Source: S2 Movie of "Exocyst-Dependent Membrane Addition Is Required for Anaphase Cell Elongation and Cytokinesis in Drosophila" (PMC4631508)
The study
The authors study how subunits of the exocyst, a complex that tethers vesicles to the plasma membrane, act in cell division in the Drosophila male germline. They compare wild-type primary spermatocytes with onion rings (onr) and funnel cakes (fun) mutants. The onr allele carries a nonsense mutation in the exocyst subunit Exo84.

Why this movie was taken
It is the onr member of a set of three (wild type, onr, fun). A primary spermatocyte in a dissected larval testis, genotype onr[z4840]/Df(3R)Espl1 according to the matching figure, expresses Sqh-GFP, the myosin II regulatory light chain fused to GFP (greyscale; brighter means more myosin II). It is filmed through anaphase and telophase. Single panel; each frame is a maximum projection of 11 optical sections 1 µm apart, one per minute, 63x objective. The printed clock runs from -04:00 to 26:00 (min:s); what its zero marks is not stated. No scale bar is visible in the frames checked.

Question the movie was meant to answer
Where is myosin II in a dividing onr spermatocyte, and how do its distribution and shape change over time?

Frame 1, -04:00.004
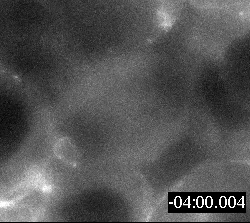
A primary spermatocyte about to divide keeps most of its myosin II in reserve: Sqh-GFP is spread diffusely through the cytoplasm of the large central cell, and I see no continuous band across its middle. The cell's borders are hard to trace, so its exact stage is uncertain; before or around anaphase onset is likely, given what the movie was made to cover.

In wild-type spermatocytes, microtubules that reach the equatorial cortex, together with Rho1, gather myosin II into a ring; centralspindlin is dispensable for that step but needed to keep the ring (PMC4029619). Motor activity tightens the ring while vesicle traffic supplies membrane to the furrow. Incomplete abscission then leaves daughters joined by a ring canal. Exo84 belongs to the exocyst, which tethers such vesicles, so the onr mutant asks whether myosin II can still assemble, and whether its ring can constrict, when membrane delivery is impaired.

A small ring, with brighter spots along its rim, already lies beside the central cell. It might be a ring canal, a contractile ring left from another division, or the cortex of a small rounded body, but one frame cannot settle this. The strongest myosin patches lie at the borders of neighbouring cells and may belong to those cells or the testis sheath. The large dark areas are probably nuclei or other regions that exclude Sqh-GFP.

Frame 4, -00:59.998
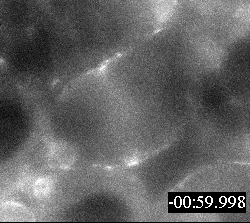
The onr spermatocyte is now recruiting myosin II to its equator, so this Exo84 mutation does not prevent the first step of ring assembly. Sqh-GFP appears as isolated cortical spots at about -03:00, extends into patchy strings on two opposite sides of the cell by -02:00, and by -01:00 each string has a bright focus. The two strings are probably opposite sides of one contractile ring seen edge-on, and the faint haze between them may be its upper or lower surface in the projection.

The build-up within minutes fits local Rho activation, with myosin filaments assembling on cortical actin from the cytoplasmic pool, though neither Rho nor actin is labelled here. This supports early anaphase. Two darker zones inside the cell flank the equator and may be spindle or chromosome regions rather than intact nuclei.

Assembly precedes obvious constriction: the cortex bends inward only slightly, if at all, at the foci. The older small ring beside the cell has blurred into a diffuse patch and remains unidentified.

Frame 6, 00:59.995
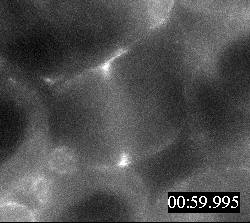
The onr spermatocyte is condensing its broad equatorial myosin II into a narrow ring, so reduced Exo84 function has not blocked this second step of ring assembly either. Over two minutes the string on one side shrinks to a single compact focus while Sqh-GFP fades from the cortex on both sides of it. On the opposite side the focus becomes a wedge pointing into the cell, although a streak persists along the border, perhaps partly in the neighbouring cell. The haze between the foci has become a clearer band, strengthening the reading of one ring seen edge-on.

Cortical flow toward the equator, or myosin loss outside a narrowing Rho zone, could produce this; one-minute frames cannot separate them. Bleaching may add to the fading, but not explain why the foci stay bright.

Constriction has barely begun: the wedge suggests a shallow furrow on one side, yet the foci remain almost as far apart as before. That delay alone does not reveal a membrane-supply defect.

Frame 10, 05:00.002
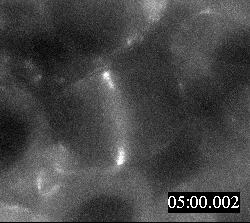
The onr spermatocyte has begun to close its myosin II ring, so the mutant ring can generate force, at least at first. The Sqh-GFP foci keep nearly the same spacing until about 02:00, then draw closer, leaving the ring roughly 10% narrower by 05:00. One focus pulls away from the neighbouring border and sinks inward with the cortex sloping in beside it, a real but shallow furrow. The border streak stays behind and fades, so it was probably residual cortex or the neighbour's myosin rather than ring.

Both foci lengthen along the equator and the band between them sharpens and bows slightly, as expected if myosin filaments align into a compact hoop seen nearly edge-on. Membrane demand should rise from here. Closure is slow: in the companion wild-type movie, a ring that already shows compact foci loses about a fifth of its width in its first three filmed minutes.

Beside the cell, two small rings come into view without clear constriction, one later appearing as a bright open arc. At roughly a fifth of the main ring's width they look broad for ring canals, described as 1–2 µm across (PMC8870657), though no scale bar is visible; they could instead be the myosin-rich edges of small rounded bodies.

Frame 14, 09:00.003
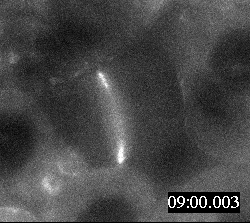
The onr spermatocyte's myosin II ring slows to a halt, although it stays assembled. After its modest early narrowing, the ring loses only about another 4% of its width by 08:00 and then nothing, and the furrow does not visibly deepen. Meanwhile both foci slim into sharp streaks along the ring, and the band joining them reads as one continuous arc, so the filaments are probably still packing or aligning.

One side of the ring drifts steadily toward one daughter half while the other stays put, tilting the division plane by a few degrees. Uneven anchoring or pull from neighbours could do this.

By now the ring has lost only about 15% of its width since 00:00, whereas the companion wild-type ring loses more than half in nine minutes. A persistent ring that does not shrink fits myosin tension balanced by a surface that cannot expand, as expected if exocyst-tethered vesicles fail to supply the furrow. Weak motor activity or poor ring attachment to the membrane would look similar, and closure along the optical axis would be hidden. The halt itself is so brief that it could still be a pause, so permanent arrest is unproven.

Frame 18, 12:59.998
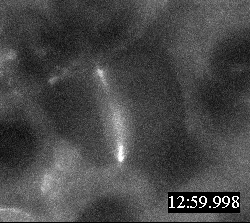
The onr spermatocyte's myosin II ring still fails to close, and it is now becoming uneven. It is no narrower at 13:00 than at 09:00, and hardly different from 05:00, so a brief pause is less likely. The furrow does not deepen either; from about 12:00 the outer end of one focus even slips back slightly toward the cell border.

Myosin nevertheless keeps rearranging. From about 09:00 that same focus thins and dims, to roughly 70% of its partner by 13:00, while the opposite one stays bright and the band between them gathers into a denser patch nearer that bright side. Local filament loss, or sliding of myosin along a ring that cannot shrink, could explain this. Bleaching alone would not be so one-sided, though tilting of the ring out of the imaged depth might contribute.

Spots along one daughter half's border, near the fading focus, merge into a faint streak by 12:00. This may be cortical myosin outside the ring, or a neighbour's. The persistent ring still fits limited membrane supply, but does not exclude weak force or faulty anchoring: in spermatocytes lacking COPII proteins, for example, rings form, come off the membrane and the furrow regresses (PMC11050551).

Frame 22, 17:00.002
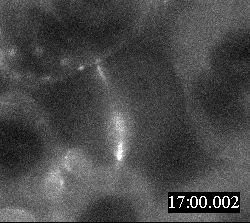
The onr spermatocyte's myosin II ring is now losing myosin on one side without having closed. The ring is no narrower at 17:00 than at 13:00, and the dim end now touches the cell border again, so the small furrow made there early on has probably slackened. The dim focus thins to a fine line at about half its partner's brightness, and the stretch between it and the central patch fades further, though it remains above its surroundings. Myosin persists mainly in that patch and the bright focus beside it.

The patch and bright focus show no clear gain to match this loss, which favours local filament disassembly over wholesale sliding, though the bright focus is at the display limit, a maximum projection cannot measure total myosin, and myosin lying at another depth could be missed. Disassembly without closure is what I would expect if the cell's telophase timing runs on while the furrow stays stuck, probably for lack of membrane. Faulty anchoring remains possible, as does poor ring maintenance: spermatocytes lacking centralspindlin also build a myosin ring, halt midway and later lose it (PMC4029619).

The cortical streak beside the fading focus breaks into spots that shift between frames and brighten, peaking around 16:00 and still clear at 17:00. Cortical myosin is thus growing beside the failing side of the ring, in this cell or in a neighbour.

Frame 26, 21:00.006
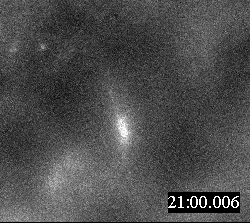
The onr spermatocyte still carries an uneven, unclosed myosin II ring at 18:00, with its Sqh-GFP foci about as far apart as at 17:00; after that, its closure can no longer be judged. Between 18:00 and 19:00 the focal depth evidently shifts, because neighbouring cells, their dark nuclei and the adjacent ring-like structures all blur at once. The replacement of two foci by one elongated patch is therefore not evidence of sudden constriction.

The patch lies roughly where the diffuse central accumulation was, so it is probably the ring's upper or lower surface, now better focused. A faint thread still runs from it toward the former dim focus. Weak myosin there at a second depth supports a truly lopsided ring.

From 19:00 to 21:00 patch and thread barely change, so this remnant is stable for at least two minutes, perhaps because its filaments stay anchored to the cortex.

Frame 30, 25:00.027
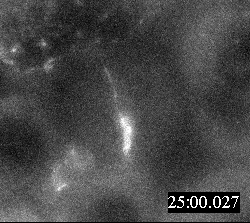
The onr spermatocyte keeps its myosin II as a lopsided band rather than as an even ring. When focus sharpens at 22:00, with the neighbouring cortex and ring-like structures crisper too, the Sqh-GFP patch resolves into a dense, slightly bent rod continuous with a thin thread. Because both are now sharp, blur alone cannot explain their unequal brightness, which strengthens the case for uneven myosin around the ring. The border spots beside the thread's end of the cell are bright again as well, so that cortical myosin has persisted.

From 22:00 to 25:00 neither rod nor thread clearly shortens, so I see no late constriction. The rod probably consists of packed filaments still held at the cortex on one side, while the thread marks the depleted part. The two earlier foci do not return as a pair, so the depth probably still differs. The rod alone is a little over a third of the starting ring's width, so shrinkage of the ring toward one side, leaving the thread along its path, also remains possible: the companion wild-type ring closes with one end almost fixed and the other sweeping in.

This persistence fits a furrow short of membrane, but cannot separate that from poor anchoring. The adjacent structures change shape without clearly closing and often look like filled rounded bodies, which weakens the case for ring canals.

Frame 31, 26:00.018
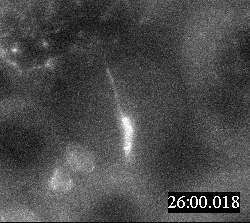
The onr spermatocyte ends the movie with its myosin II still held in a lopsided band: the dense Sqh-GFP rod and its thin thread keep essentially the same length, bend and contrast from 25:00 to 26:00. This stability suggests filaments that stay anchored and hardly turn over, rather than still shortening; in wild-type spermatocytes, photobleaching shows that Sqh exchanges little at the furrow (PMC8870657).

Over the whole movie, myosin recruitment and ring compaction work in this Exo84 mutant, and the ring narrows by about 15% before it stalls at about 08:00. The defect therefore appears after assembly, during sustained closure. The companion wild-type ring shrinks to about a third of its width within thirteen minutes. That fits a furrow deprived of exocyst-tethered membrane, but no vesicles or membrane are labelled here, so this cause is inferred.

Beside the cell, the ring-like structures now appear as two separate rounded patches, and the short bright streak on one is gone. A small tilt or focus change could explain this, so their identity remains unproven.

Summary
Dividing spermatocytes build an equatorial myosin II ring whose tension pulls in the cortex, and the furrow also needs new membrane, which the exocyst helps deliver. In this onr cell, Sqh-GFP is diffuse at -04:00, reaches the equatorial cortex between -03:00 and -01:00, and condenses into two foci by 01:00, probably opposite sides of one ring. The ring narrows by about 10% between 02:00 and 05:00, with a shallow furrow, and by about 15% in all at 08:00, then stops; by 18:00 it is about 5% wider again, as one end slips back to the border. While stalled, myosin still rearranges: the ring sharpens by 09:00, and from then on one side dims, to about half the other by 17:00. Focus shifts between 18:00 and 19:00. From 22:00 to 26:00 a dense rod continues into a thin thread, with little change. Together they span nearly the width of the stalled ring. Assembly and compaction therefore work, while sustained closure apparently fails. Scarce membrane is a plausible cause, but neither membrane nor vesicles are labelled.

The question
Myosin II moves from a diffuse cytoplasmic pool (-04:00) to the equatorial cortex, forming a compact ring seen nearly edge-on (00:59). The ring narrows slightly, stalls and becomes lopsided (12:59), ending as a rod with a thread (26:00). The movie answers the question clearly for location and for shape up to 18:00, but only partly afterward. The focus shift (compare 12:59 with 21:00) leaves two readings of the rod: the bright part of an unclosed ring, or a smaller, off-centre ring, with the thread marking a one-sided furrow. The companion wild-type ring loses more than half its width in nine minutes and keeps a short, dense band, so closure here is abnormal by comparison; the fun ring narrows by about a third and then also stalls. One cell per genotype cannot show that the defect is typical or caused by Exo84 loss.

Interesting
1. The ring becomes lopsided: one side thins while the other stays dense (12:59, 26:00). Myosin may be lost locally, or the furrow may advance from one side. The fun ring also dims on one side late, and the wild-type ring closes from one side without such thinning, so off-centre closure alone is not the defect. I am fairly sure of the asymmetry, unsure of its cause. Three-dimensional imaging with a membrane marker, plus photobleaching each side, would separate these.

2. The ring keeps packing its filaments while its width barely changes (05:00 to 09:00), suggesting that compaction and closure are separable. I am moderately sure, since closure along the optical axis is hidden. Laser-cutting the stalled ring would test for tension: strong recoil would argue against weak force, though attachment would need its own test.

3. A myosin streak forms at the border beside the dimming focus around 12:00 (12:59 shows it), then breaks into spots that brighten to about 16:00 and are bright again at 26:00. Cortical contractility may spread outside the ring, or the streak may belong to a neighbour. My confidence is low. Membrane labelling, a Rho activity sensor and mosaic Sqh-GFP expression would assign it.

